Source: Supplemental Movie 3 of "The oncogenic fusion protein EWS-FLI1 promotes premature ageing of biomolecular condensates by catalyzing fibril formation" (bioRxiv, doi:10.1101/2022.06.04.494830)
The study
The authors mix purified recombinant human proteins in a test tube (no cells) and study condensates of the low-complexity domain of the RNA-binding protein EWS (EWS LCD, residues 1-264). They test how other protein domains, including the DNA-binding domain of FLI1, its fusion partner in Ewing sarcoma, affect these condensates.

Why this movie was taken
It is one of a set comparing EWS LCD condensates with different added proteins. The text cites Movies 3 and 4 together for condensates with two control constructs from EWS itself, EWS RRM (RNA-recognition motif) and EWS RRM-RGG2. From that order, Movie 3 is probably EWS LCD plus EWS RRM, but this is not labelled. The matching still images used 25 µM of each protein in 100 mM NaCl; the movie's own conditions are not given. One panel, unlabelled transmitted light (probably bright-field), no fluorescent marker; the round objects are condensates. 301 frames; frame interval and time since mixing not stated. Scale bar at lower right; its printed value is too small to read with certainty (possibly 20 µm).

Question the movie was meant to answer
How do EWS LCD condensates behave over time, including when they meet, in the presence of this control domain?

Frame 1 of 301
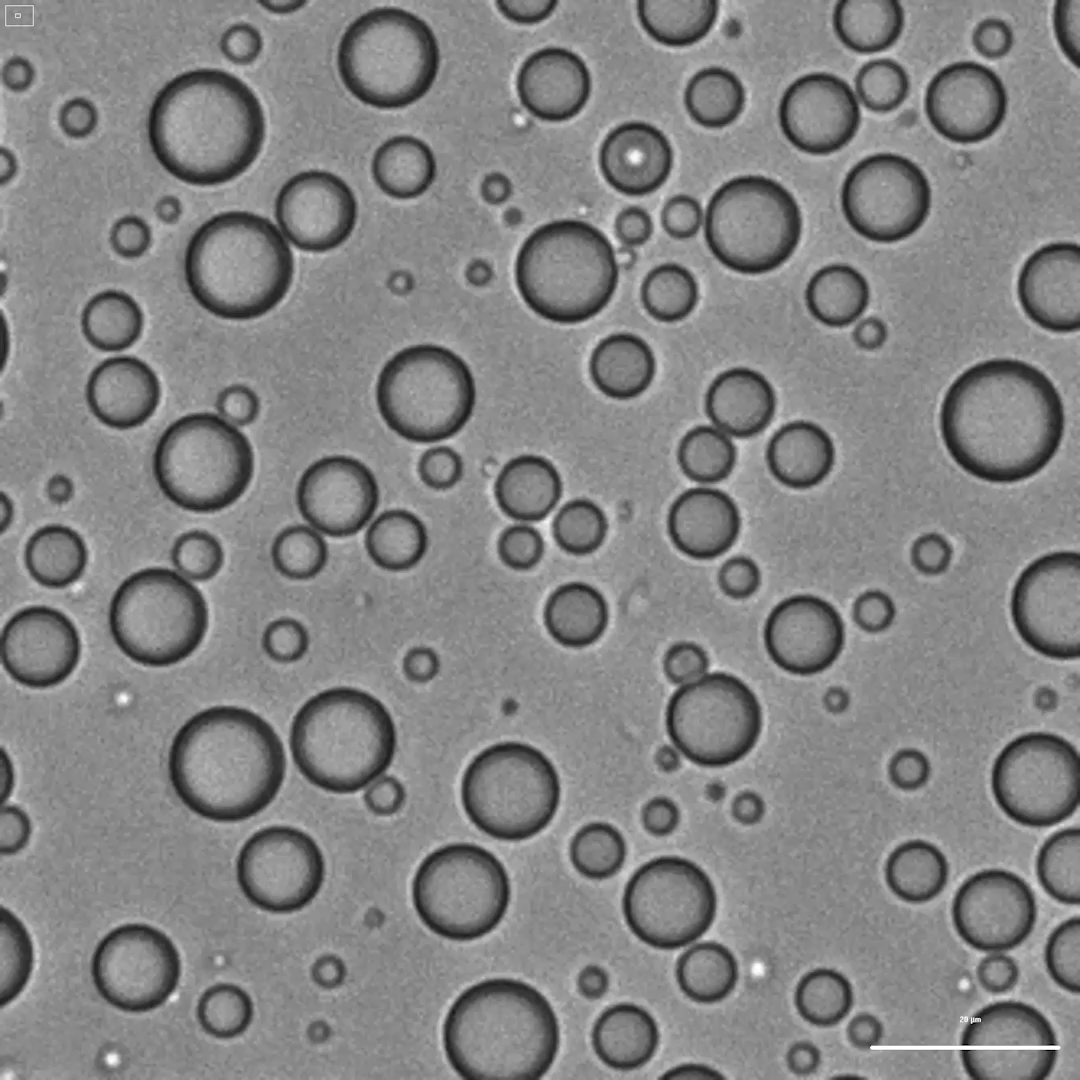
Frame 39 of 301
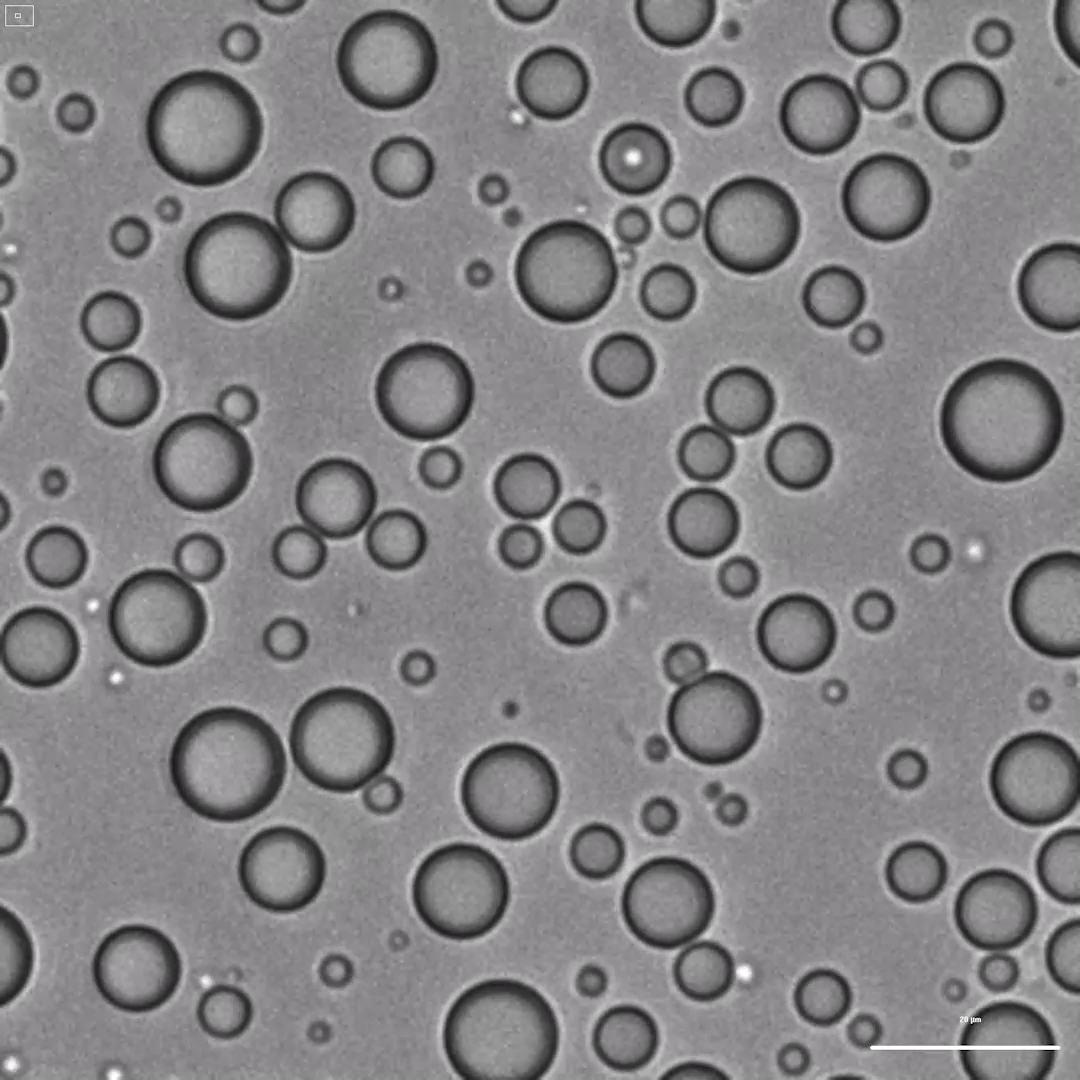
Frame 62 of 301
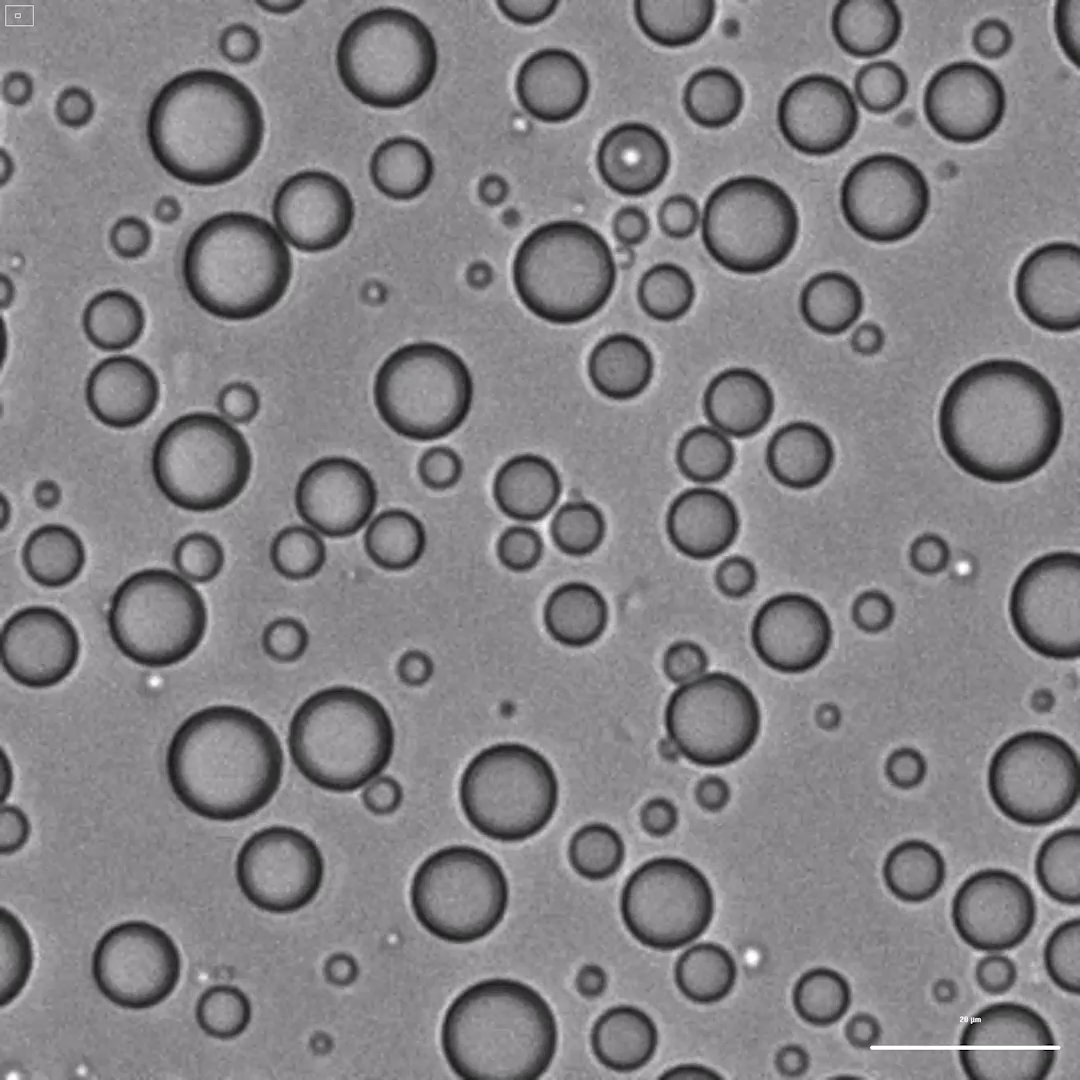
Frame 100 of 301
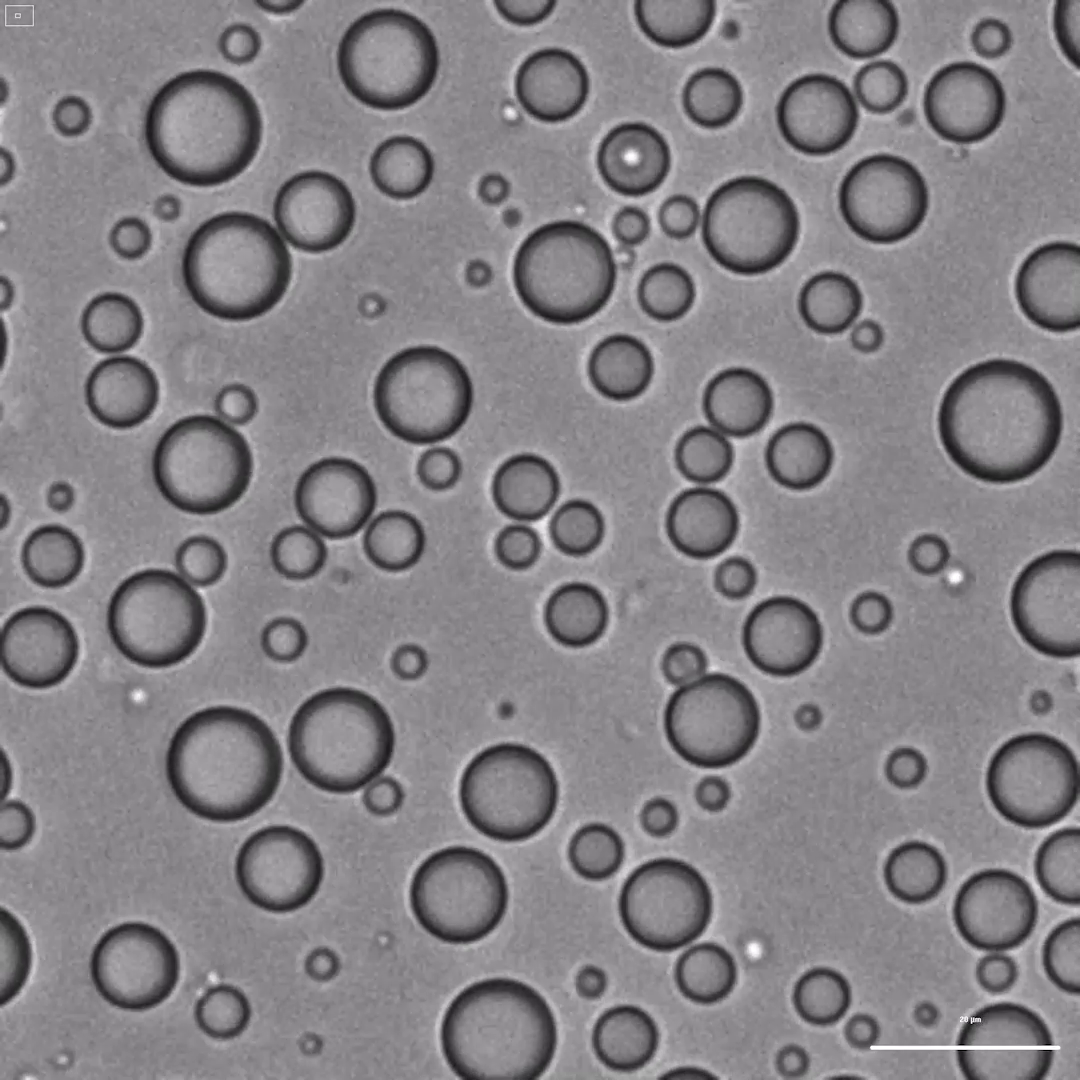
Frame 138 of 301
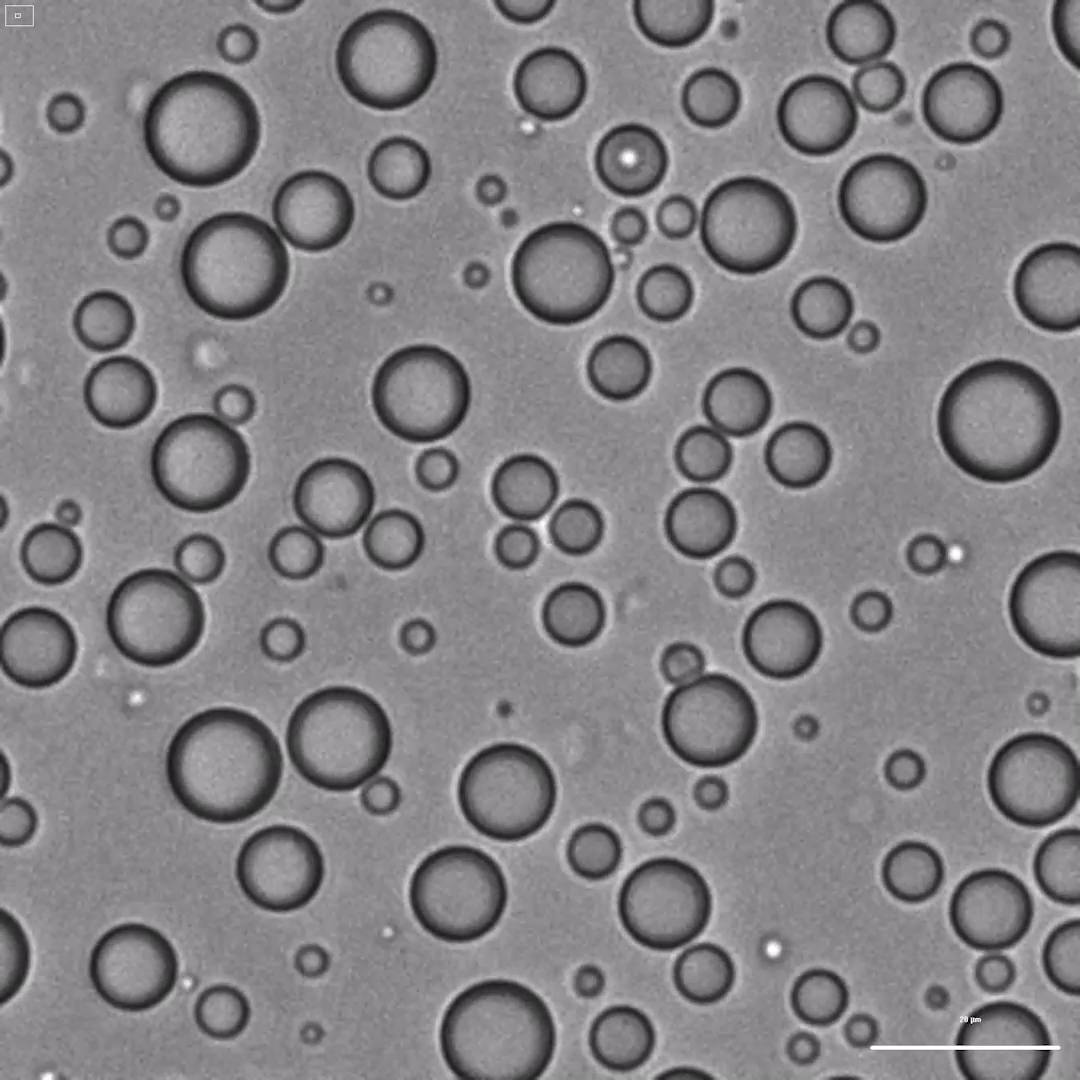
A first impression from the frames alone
Fusion seems limited to pairs with a mobile partner; resting neighbours stay separate although the dense phase is liquid. Seen: most pairs that start edge to edge are still separate at the end, while joined droplets are round within one to two frames. In the clear fusions (51-53, 87-88, 221-222, 260-261, 272-280), at least one partner had been wandering or had just been moved. Known: once dense phases connect, low viscosity and surface tension give fast rounding, so the barrier comes before connection. Inference: floor adhesion holds resting neighbours a thin film apart, or a charged or protein-rich surface stabilises that film. Liquid condensates can then look fusion-resistant, which matters when fusion counts are used to compare added domains.

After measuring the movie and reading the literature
Droplets at rest rarely merge with neighbours
In this film of protein droplets, 6 of 9 close pairs with a drifting partner merged and 0 of 13 pairs of parked droplets did, but whether parked pairs are held apart, held at different heights or protected by their surfaces was not tested.

The cause of the pattern below is untested: the movie has no height data, coated-floor control, salt series or forced contacts.

Liquid protein droplets are expected to merge when they touch, and counting mergers is a common test of whether a condensate is liquid. In this movie, probably EWS LCD with its RRM domain, that count also depends on which droplets move.

What is seen. I tracked 79 droplets over nearly the whole movie and confirmed seven mergers by eye, at frames 51-52, 89-90, 144-145, 221-222, 260-261, 272-273 and 278-280. The first reader misdated one and missed one. Merged droplets were round within one or two frames. Of nine close pairs with a mobile partner six merged; of thirteen fixed pairs none did (p = 0.003 with one merged pair omitted). The mobility cutoff was chosen after seeing the data, and the margin is thin.

Distance. In the four mergers whose gap I could follow, the dark rings ended deeply overlapped (7.5-9.4 px), and 11 of 13 fixed pairs never went past 5.2 px. Visible rings lie outside the true edge, so pairs that look edge to edge may be a fraction of a micrometre apart. But distance does not explain everything. Two merging pairs had been equally deep about 60 frames earlier, two fixed pairs went deep and never merged, and at matched depth mobile pairs still merged more. Mobility and distance cannot be separated here.

Delay. Pairs stayed in ring overlap for about 5 to more than 150 frames before merging, so the slow step comes before connection. Three of nine mobile pairs did not merge; one droplet slid 1.5 µm around its neighbour at constant spacing throughout. Mobility is therefore not enough.

Interpretation. Floor anchoring plus a slow film step is my best account (about 45%), but inferred. Partner jitter was largely independent in 12 of 13 resting pairs, a weak test because it is near localisation noise. Survivor selection is the most serious rival: pairs present at the start had already failed to merge, and new contacts need motion. A charged surface or a height offset also remains possible.

Repeat. Movie 4 agrees weakly: about 8,000 fixed-pair contact frames without a verified merger and one merger with a mobile partner, but only three mobile pairs. Movies 1 and 2 were not counted.

Literature. Fig. 2a and the retrieved text say only that these condensates 'retained the ability to fuse'. Slow coalescence by settling and Brownian motion, and charge as a possible barrier, are in print. What is left is a caution and a set of counts, not a new mechanism.

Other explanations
1. Survivor selection (about 50% that it is a large part): pairs present at frame 1 had already failed to fuse, while new contacts need motion, so the mobility label is partly circular. For: all the fixed pairs kept were present from the start. Against: the 260-261 pair was edge to edge from frame 1 and fused after its gap shrank. Not excluded.
2. Charged or protein-rich surface film as the main cause (about 25%): for, long contact before fusion, one sliding pair, deep fixed pairs that do not fuse. Against, 11 of 13 fixed pairs stay farther apart than the measured fusing pairs. Untested: no charge or salt data.
3. Height offset as the main cause (about 20%): for, the pair at -8 px, with its small dark droplet, looks out of plane. No z data.
4. Gelled droplets: nearly excluded in this movie by rounding in 1-2 frames in all 7 fusions; the frame interval is unknown.
5. Drift, duplicate frames or tracking error: excluded for the 7 fusions, all checked by eye.

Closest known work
Nearest opened: PMC11053090 (by keyword). Coacervates and condensates on passivated glass coalesced slowly by settling and Brownian motion; charged interfaces 'could be more stable against fusion, as predicted by classical emulsion theory'. Same: motion brings droplets together and a surface barrier is proposed. Left as new: only the counts for these EWS LCD movies, fixed against mobile pairs, with gap and dwell.
PMC11788481 (abstract opening only): simulated condensates that persist as many droplets; sticker exchange controls fusion. Different: no floor.
PMC8613291 (abstract opening only): chromatin network retards nucleoli coalescence. Different: a nuclear network, not a floor.
Only two searches were made, so absence from print is not established.

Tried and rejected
Sphere-on-floor contact geometry separates fusing from resting pairs in the same direction, but needs an edge correction known only to 0.2-3.5 px, so it is not used as proof. The rigidly moving resting pair (748,225)/(680,217), ratio 0.04, belongs to a five-droplet co-moving group with non-touching members, so it is not evidence of pair bonding. Seven apparent fusion sites in Movie 4 were rejected by eye. The first droplet inspected for '87-88' did not fuse; the event is at 89-90. The claim that distance predicts fusion better than mobility was dropped: the gap split gave p = 0.011 with hand-entered approximate counts, weaker than p = 0.003 for mobility.

